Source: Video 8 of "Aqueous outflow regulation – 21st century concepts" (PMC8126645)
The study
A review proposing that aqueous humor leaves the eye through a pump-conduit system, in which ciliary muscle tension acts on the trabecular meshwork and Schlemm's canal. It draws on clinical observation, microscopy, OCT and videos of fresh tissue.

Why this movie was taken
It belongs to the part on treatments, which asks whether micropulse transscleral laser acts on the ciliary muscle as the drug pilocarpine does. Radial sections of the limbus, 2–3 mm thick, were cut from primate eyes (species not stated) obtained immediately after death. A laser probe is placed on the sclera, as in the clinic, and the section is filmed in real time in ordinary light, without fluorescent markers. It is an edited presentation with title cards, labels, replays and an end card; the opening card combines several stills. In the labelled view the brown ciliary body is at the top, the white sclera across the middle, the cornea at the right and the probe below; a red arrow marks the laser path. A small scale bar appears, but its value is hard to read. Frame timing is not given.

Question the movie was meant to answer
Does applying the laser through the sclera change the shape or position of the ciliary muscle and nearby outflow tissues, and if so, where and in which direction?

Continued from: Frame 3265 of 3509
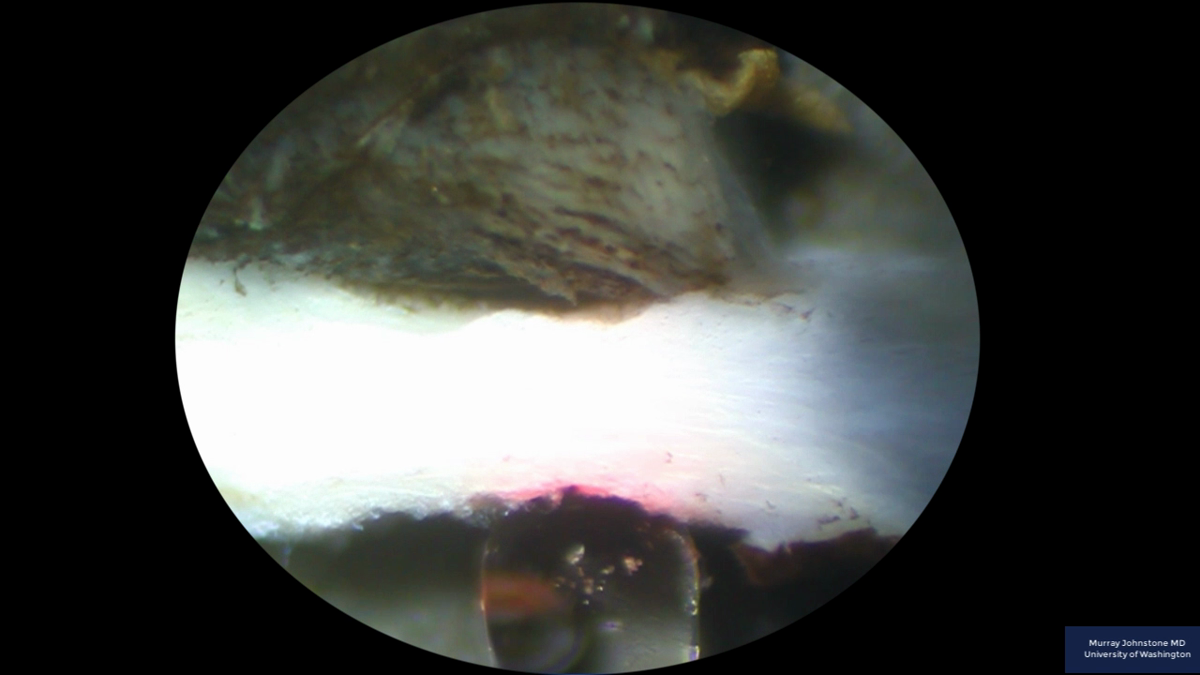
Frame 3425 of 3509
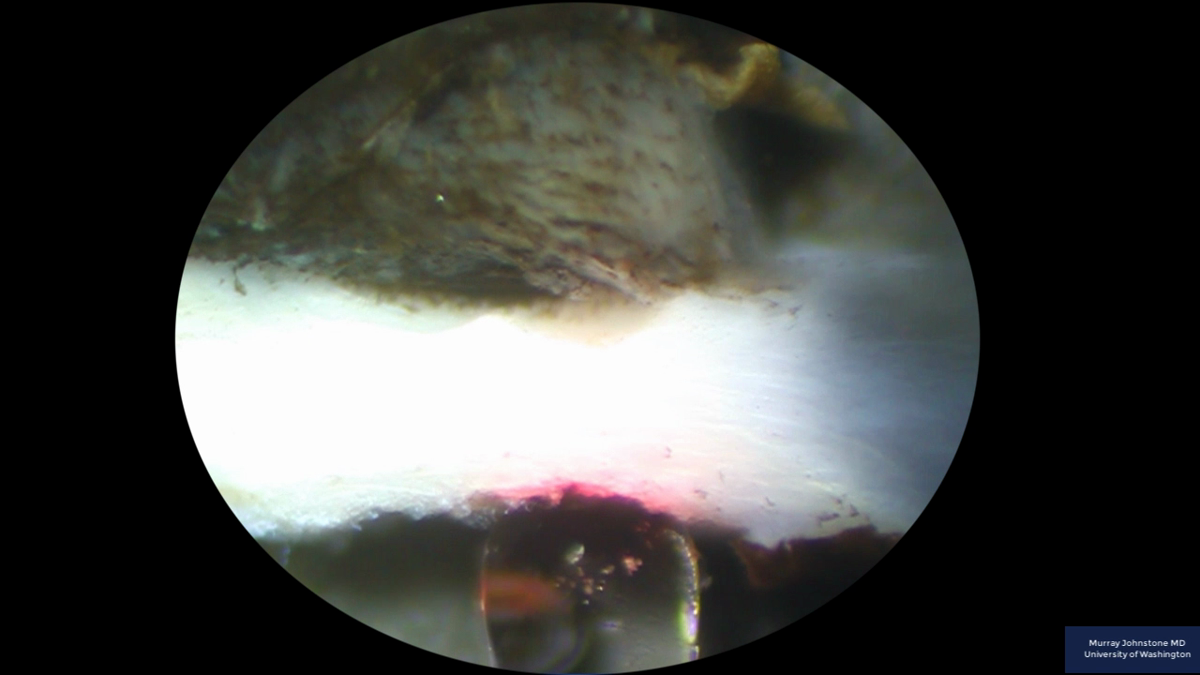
The outer longitudinal muscle again bunches and pales, and the tan zone deepens into the inner sclera, fast at first and then hardly at all; the restored strands between passes are a labelled replay, so this is still one exposure. The tan zone is a shallow dome, broadest against the muscle and tapering toward the probe, while the sclera touching the probe stays uncoagulated as far as overexposure lets me see. That shape fits heat generated in pigmented muscle and conducted back into collagen. The dome spans about four-fifths of the probe tip's width, so probably only the beam's centre passes the coagulation threshold, with milder, invisible heating around it.

For the movie's question, in this one slice transscleral laser shortens the longitudinal muscle locally and pulls the tissue beside the meshwork backward, and bows the limbal wall inward for a time, partly as pilocarpine would. Paling and the lasting backward shift favour thermal shrinkage over contraction, and the film cannot show whether Schlemm's canal opens or outflow rises.

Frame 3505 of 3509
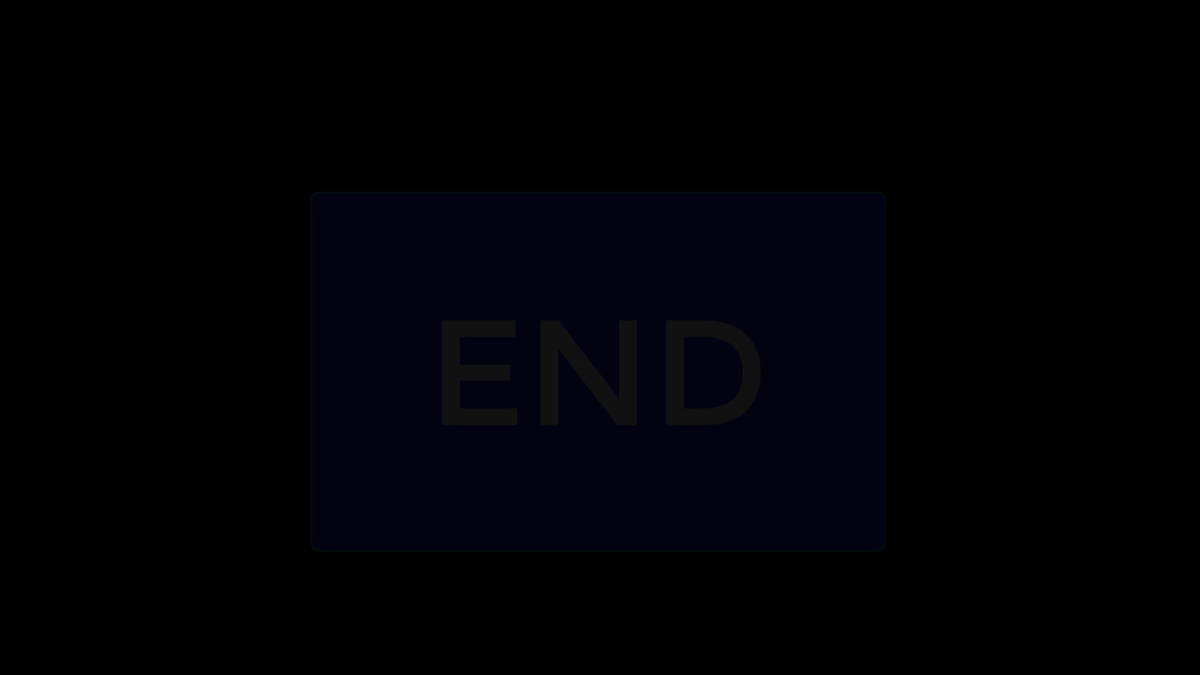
The longitudinal muscle shows no further response: the tissue is last seen with its outer bundles still bunched and pale and the tan zone still in the inner sclera, and then the end card replaces it and fades. This last pass is cut at about the point where heating probably ends, so the partial settling seen after earlier passes is missing here. No pass runs long enough to show any late relaxation, and lasting shortening is shown only for the length of the clip.

All the replays seem to come from one exposure of one cut slice, without blood flow or eye pressure and at more energy than clinical treatment. Whether living muscle contributes remains open. Atropine should block pilocarpine-like receptor signalling but not direct heat-triggered contraction; a slice whose muscle had already been killed would be a stronger test, because shrinkage of protein and collagen should largely persist there while active contraction should not.

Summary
The longitudinal ciliary muscle normally pulls on the scleral spur and trabecular meshwork, opening the outflow route (known from other work, PMC10607137). In this cut slice, laser light crosses pale sclera and is probably absorbed by melanin between muscle bundles. Frame timing is unknown, so times are frame numbers.

Held reference views (745–1121) show long, separate outer strands. During the exposure (about 1279–1327, shown complete by 1377), they retract into a pale knot beside the sclera, from both sides toward the heated patch (2705). Replays (1489–1625) show the muscle changing first; a tan zone then deepens into the inner sclera and nearly stops. From the same exposure on, tissue beside the meshwork slides backward by about 7–8% of the probe's width (1377, 2081, 2377). The limbal wall also bows inward by up to about 3% of it and then mostly settles. Inner bundles keep their texture but are dragged outward toward the knot. The motion stops as a reddish tint, probably aiming light, returns; the knot and the backward shift then persist to the end of each full replay (1377, 3113). All passes replay one exposure. Local heat shrinkage pulling on connected tissue is the likeliest explanation.

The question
Answered for this slice, not for patients. Laser through the sclera does change the ciliary muscle: its outer longitudinal bundles shorten and bunch toward a patch at their scleral base (1377, 1489, 2705). Nearby outflow tissue moves backward toward that patch and keeps the shift (1377, 2081, 2377). It also moves inward, but less, mostly transiently, and together with the wall beneath it. The motion fades to almost nothing about a third of the way through the wall and in the far posterior sclera (2081, 3265), so it is not drift. These directions partly match pilocarpine, but paling, local convergence, outward dragging of inner muscle and lack of recovery favour coagulation over contraction. Schlemm's canal and outflow are not visible. One slice without blood flow or eye pressure, given more energy than clinical treatment, cannot establish the effect in patients.

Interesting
First, the sclera changes after the muscle, as a shallow tan dome (1489, 3425), and part of the meshwork's backward shift precedes it. Heat probably spreads from pigmented muscle into collagen, which then scatters less. I am sure of the order, moderately of the cause. Thermal imaging, collagen second-harmonic imaging and albino tissue would test it.

Second, the deformation has two parts: a backward shift that stays, and an inward bow that mostly reverses once heating probably ends (1377, 3113). Permanent shrinkage plus reversible thermal swelling or bending would explain this. I am sure of the two time courses, less of the causes; tilt of the slice out of the image plane could contribute to the bow. Recording a longer cooling period, with a thermal camera and a side view, would help.

Third, white inner wall beside the meshwork is sheared backward over nearly still outer wall (2081, 2377), while uncoagulated inner muscle is dragged outward (2881, 3265). Intact cells in both places are probably stretched. Tracking before and after cutting the anterior tendons, OCT of the canal, and viability dyes in living and killed slices could separate stretch, injury and active contraction.

